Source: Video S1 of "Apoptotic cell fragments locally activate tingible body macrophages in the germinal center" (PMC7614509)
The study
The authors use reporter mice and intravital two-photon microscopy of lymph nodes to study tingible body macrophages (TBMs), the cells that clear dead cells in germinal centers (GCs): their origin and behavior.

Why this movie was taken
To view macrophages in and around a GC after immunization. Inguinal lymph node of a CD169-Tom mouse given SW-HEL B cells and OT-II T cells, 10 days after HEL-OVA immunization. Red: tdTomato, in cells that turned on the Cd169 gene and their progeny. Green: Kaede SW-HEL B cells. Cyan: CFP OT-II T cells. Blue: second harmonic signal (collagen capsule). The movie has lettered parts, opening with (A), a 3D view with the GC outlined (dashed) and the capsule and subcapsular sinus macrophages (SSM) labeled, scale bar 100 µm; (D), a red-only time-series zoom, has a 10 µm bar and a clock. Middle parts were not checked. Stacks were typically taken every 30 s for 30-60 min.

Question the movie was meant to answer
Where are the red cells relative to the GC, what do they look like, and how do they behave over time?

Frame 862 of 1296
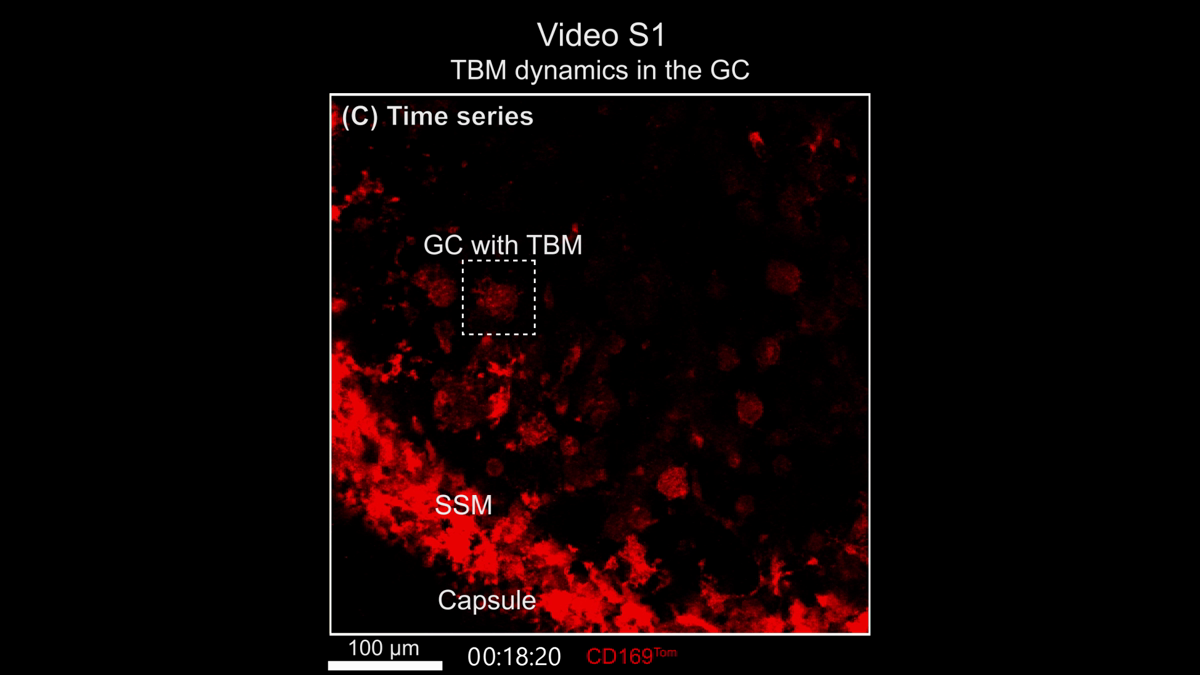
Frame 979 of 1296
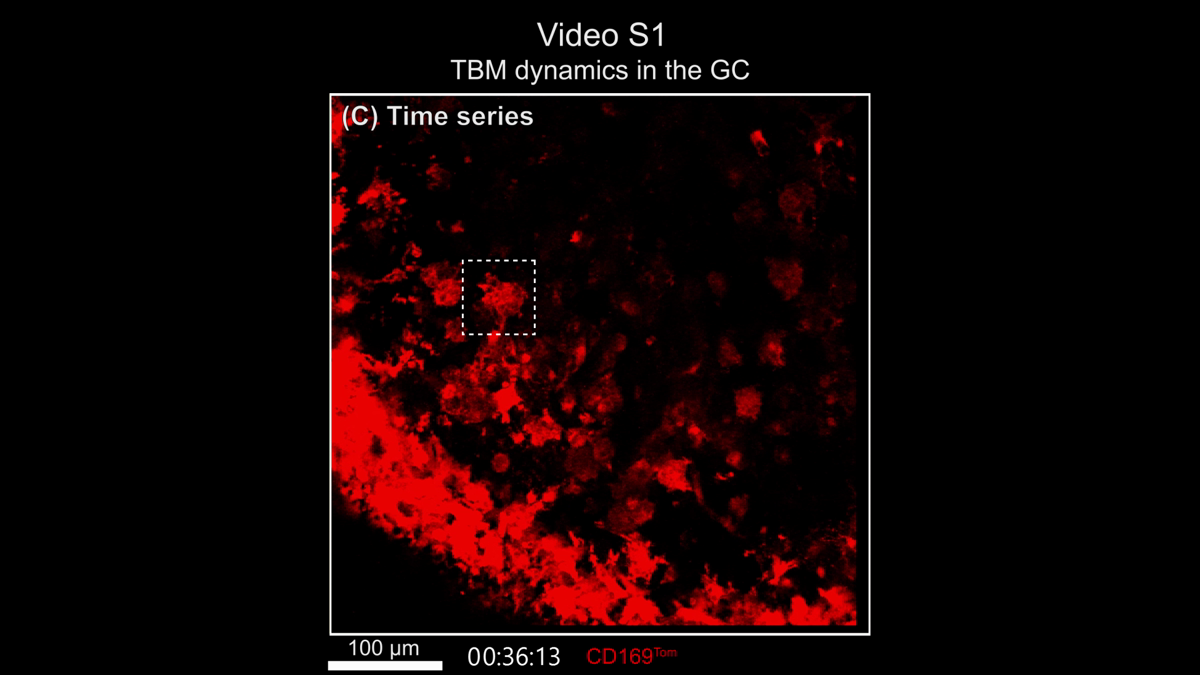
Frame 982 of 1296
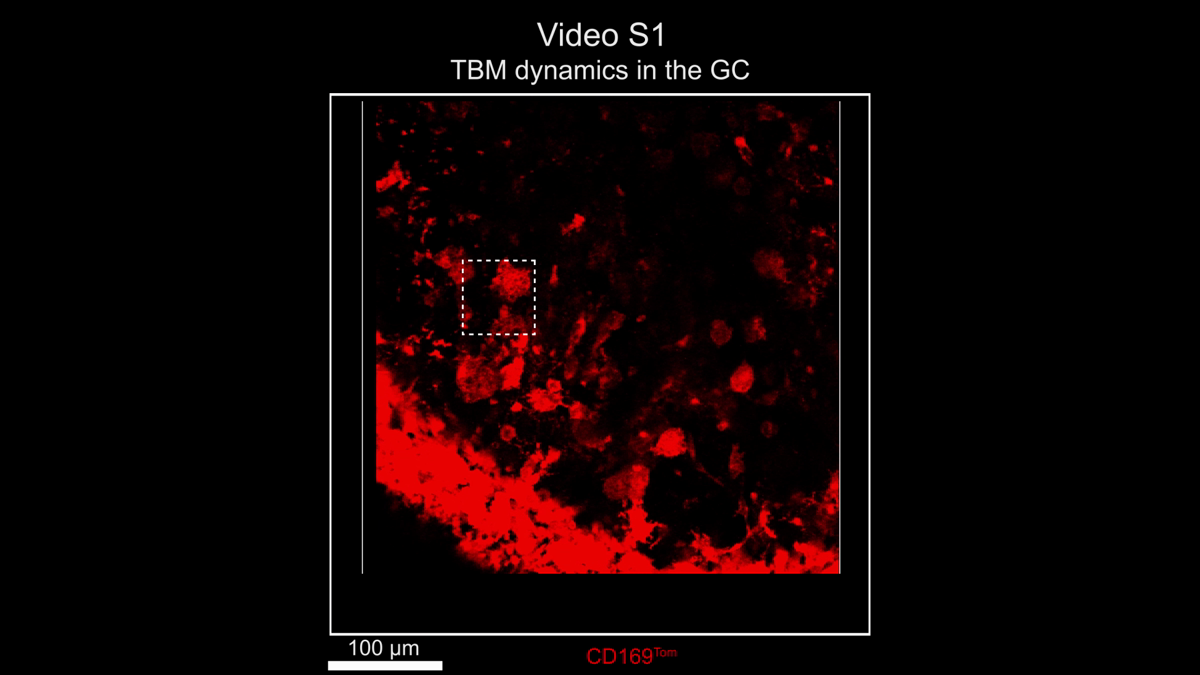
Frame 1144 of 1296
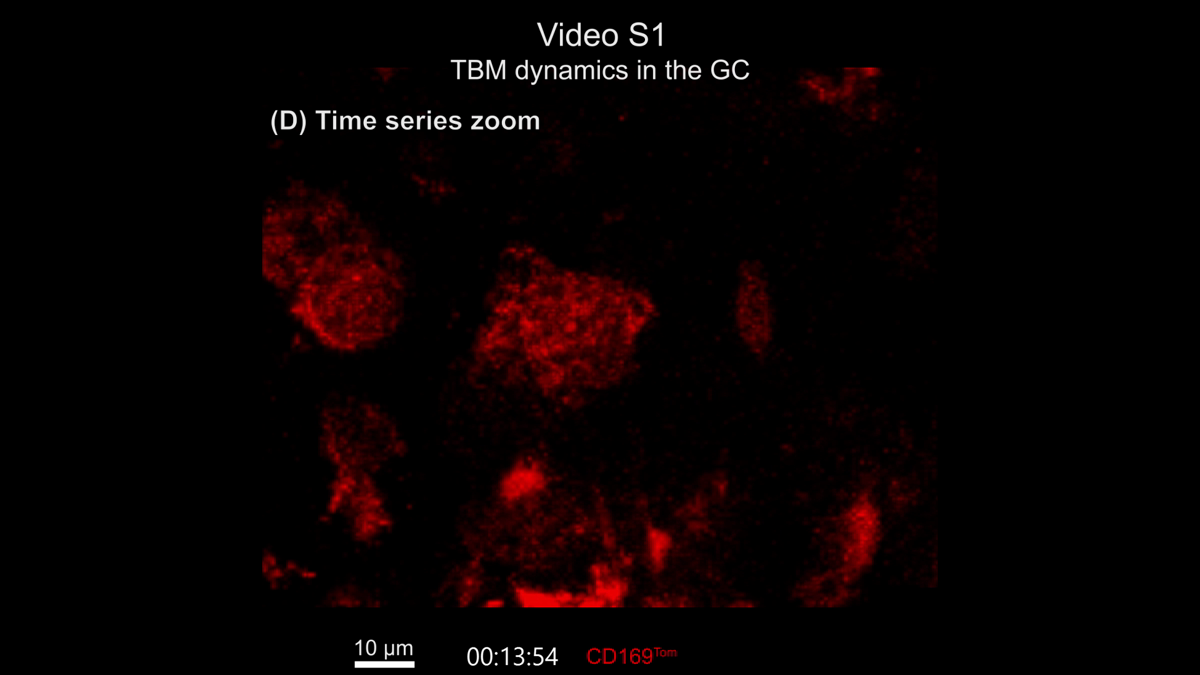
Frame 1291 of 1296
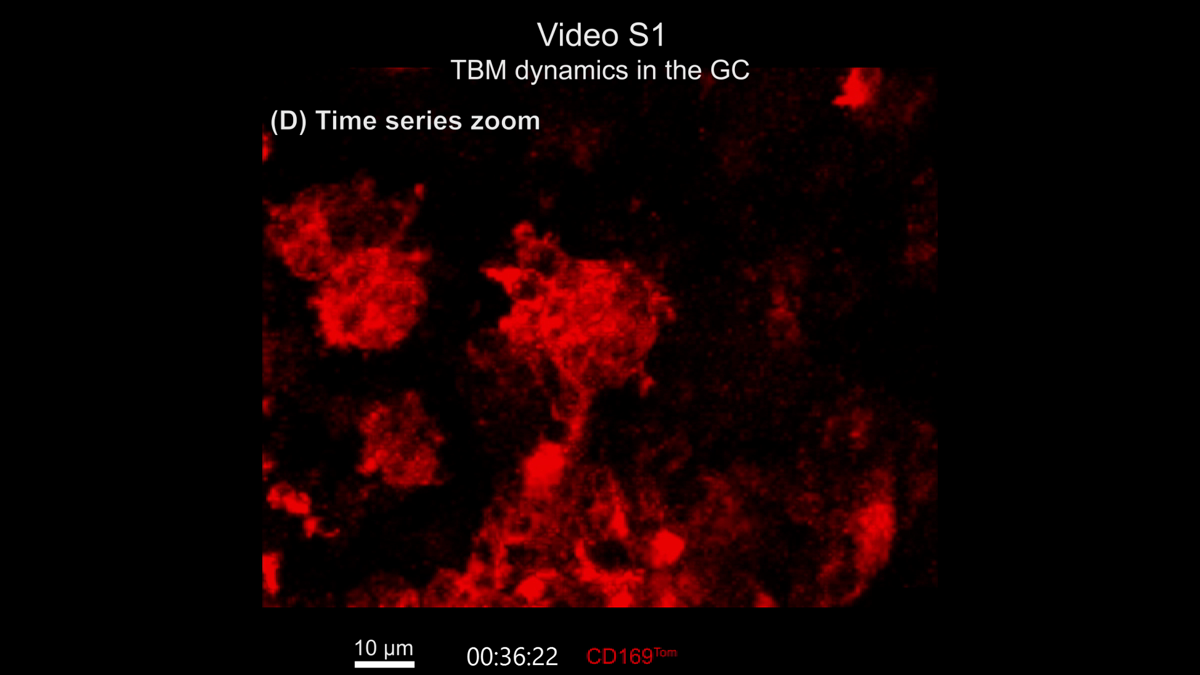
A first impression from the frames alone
A second macrophage may lean toward the cargo and share, or even own, the capturing process. The compact bright cell is rounded or squarish at 2–8 min, tilted near 14 min, and elongated toward the marked TBM by 19–25 min, before the ring appears. At 30:52 the ring and its tapered tip lie close to this cell, with a gap still visible toward the marked TBM. By 36:22 one strand joins both cells. The notes assign the process to the marked TBM because of that final continuity, but the earlier frame also allows an origin in the compact cell. Two phagocytes meeting at one cargo could mean competition, hand-over or a macrophage–macrophage bridge, which are all inferences.

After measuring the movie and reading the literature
Neighbor stretches near a macrophage catching debris
In one event, a small bright red body beside a debris-eating macrophage stretches toward the spot where a green fragment is wrapped; the wrapping more likely comes from the macrophage, but whether the small body shares in it could not be tested.

The decisive test, following the strand plane by plane over time with neighbors in different colors, could not be run. This is one event in one movie, and the close-ups of Videos S3 to S5 were not available.

Germinal center macrophages stay in place and send out processes to catch fragments of dead B cells. The first reader saw a compact red body lean toward a capture site and suggested it might share or own the capturing process.

The stretching is real but less clean than described. At the same bright display level the aspect ratio rises from 1.14 (8 frames, 5–11 min) to 2.19 (9 frames, 23–30 min), while 3 of 3 neighboring red objects became rounder. It has begun by 18 min, before the ring appears near 26 min. Against this, the dimmer frames at 0–5 min are often elongated too (1.21–2.36), and the body shortens again when contact is closest (1.67). It may stretch on and off.

The ring first hangs from the underside of the marked macrophage. From 26:16 to 29:29 the connection is brighter on that side in 6 of 6 frames, a window chosen after measuring. Over all 17 ring frames it is brighter on that side in 11, on the compact body's side in 4 and equal in 2. So early ownership by the marked macrophage is favored, and late ownership is undecided.

The color version shows two green bodies. One stays at the compact body in 56 of 56 frames. Another moves across the gap at 19–25 min and is then covered by red: 0.09 of the macrophage's level at 25:36, 0.51 at 28:50, a dip to 0.34 at 31:08, then 0.62. That it is one body throughout is inferred. At 21:56 it stretches toward the compact body, so an early touch is possible.

In the single z-stack, whose time is unknown, both are bright in 3 of 8 slices but peak in different ones. Late contact could therefore be overlap in projection. The compact body is small and may be a protrusion of the mottled neighbor.

My reading, at about 70%, is ordinary capture by the marked macrophage beside a stretching, loaded neighbor. The source paper reports capture by single macrophages (Fig 2J); in the text and figures examined I found no second macrophage at the same fragment. What remains new is that one observation. Competition, hand-over or a bridge is untested, and what makes the neighbor stretch is unknown.

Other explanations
(a) The compact body owns the process (about 12%). For: tip at the ring, green body stretched toward it at 21:56, compact-side neck brighter in 4 of 17 frames. Against: 0 of 6 in the early ring window.
(b) Joint capture, competition or hand-over (about 12%). For: elongation before the ring, similar necks in the late frames, 3 slices shared in depth. Against: no cargo seen passing between cells; movie ends unresolved. A piece splitting from the compact body's particle near 21:56 is not excluded, though a second green peak was already traced on the TBM side from 19:10.
(c) Neither, or undecidable: separate structure or a third process (about 6%).
Separate questions, not exclusive of the above:
(d) The late contact is projection overlap only (about 30%). For: maximum projection, peaks in different slices (436–442 against 448–451), depth at 30–36 min unknown. Against: 3 shared slices.
(e) The compact 'cell' is a blunt protrusion of the mottled neighbor (about 40%). For: small (mostly 20–60 µm²), seated on that cell. Against: much brighter (p95 247 against p90 158, slice 448).
(f) Elongation is only display or drift: unlikely in matched frames, since 3 of 3 neighbors rounded, but dim early frames with AR up to 2.36 mean it may be intermittent shape change.

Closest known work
PMC7614509 (opened in parts; nearest): single TBMs capture Kaede fragments with processes. Left as new: only that a second red, cargo-bearing body stretches toward and meets one capture site, 1 event.
PMC9592609 (opened in parts): proposes territory-dependent competition, astrocytes clearing microglial debris before other microglia; brain, different cells, a hypothesis.
PMC7262594 (opened in parts): Drosophila macrophages draw in debris by filopodial phagocytosis; single macrophages.
Not opened, abstract opening only: PMC2276033 (TBM antigen regulation), PMC6222982 (nanotube review).

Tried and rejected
Field-wide stretch as the cause of elongation: rejected in matched frames (3 of 3 neighbors rounded). Wholly different depth: not supported (3 of 8 slices shared), though the peaks differ. Compact body giving its own particle upward: not supported (56 of 56 frames keep a green peak there), but splitting is not excluded. The 30:51 gap as detachment: neck is equal on both sides. Repeat in S3, S4, S5: close-ups not decoded. Searches on sharing, hand-over, bridges and phagocyte territories showed no paired TBM event; a title search for a second TBM study did not return it.

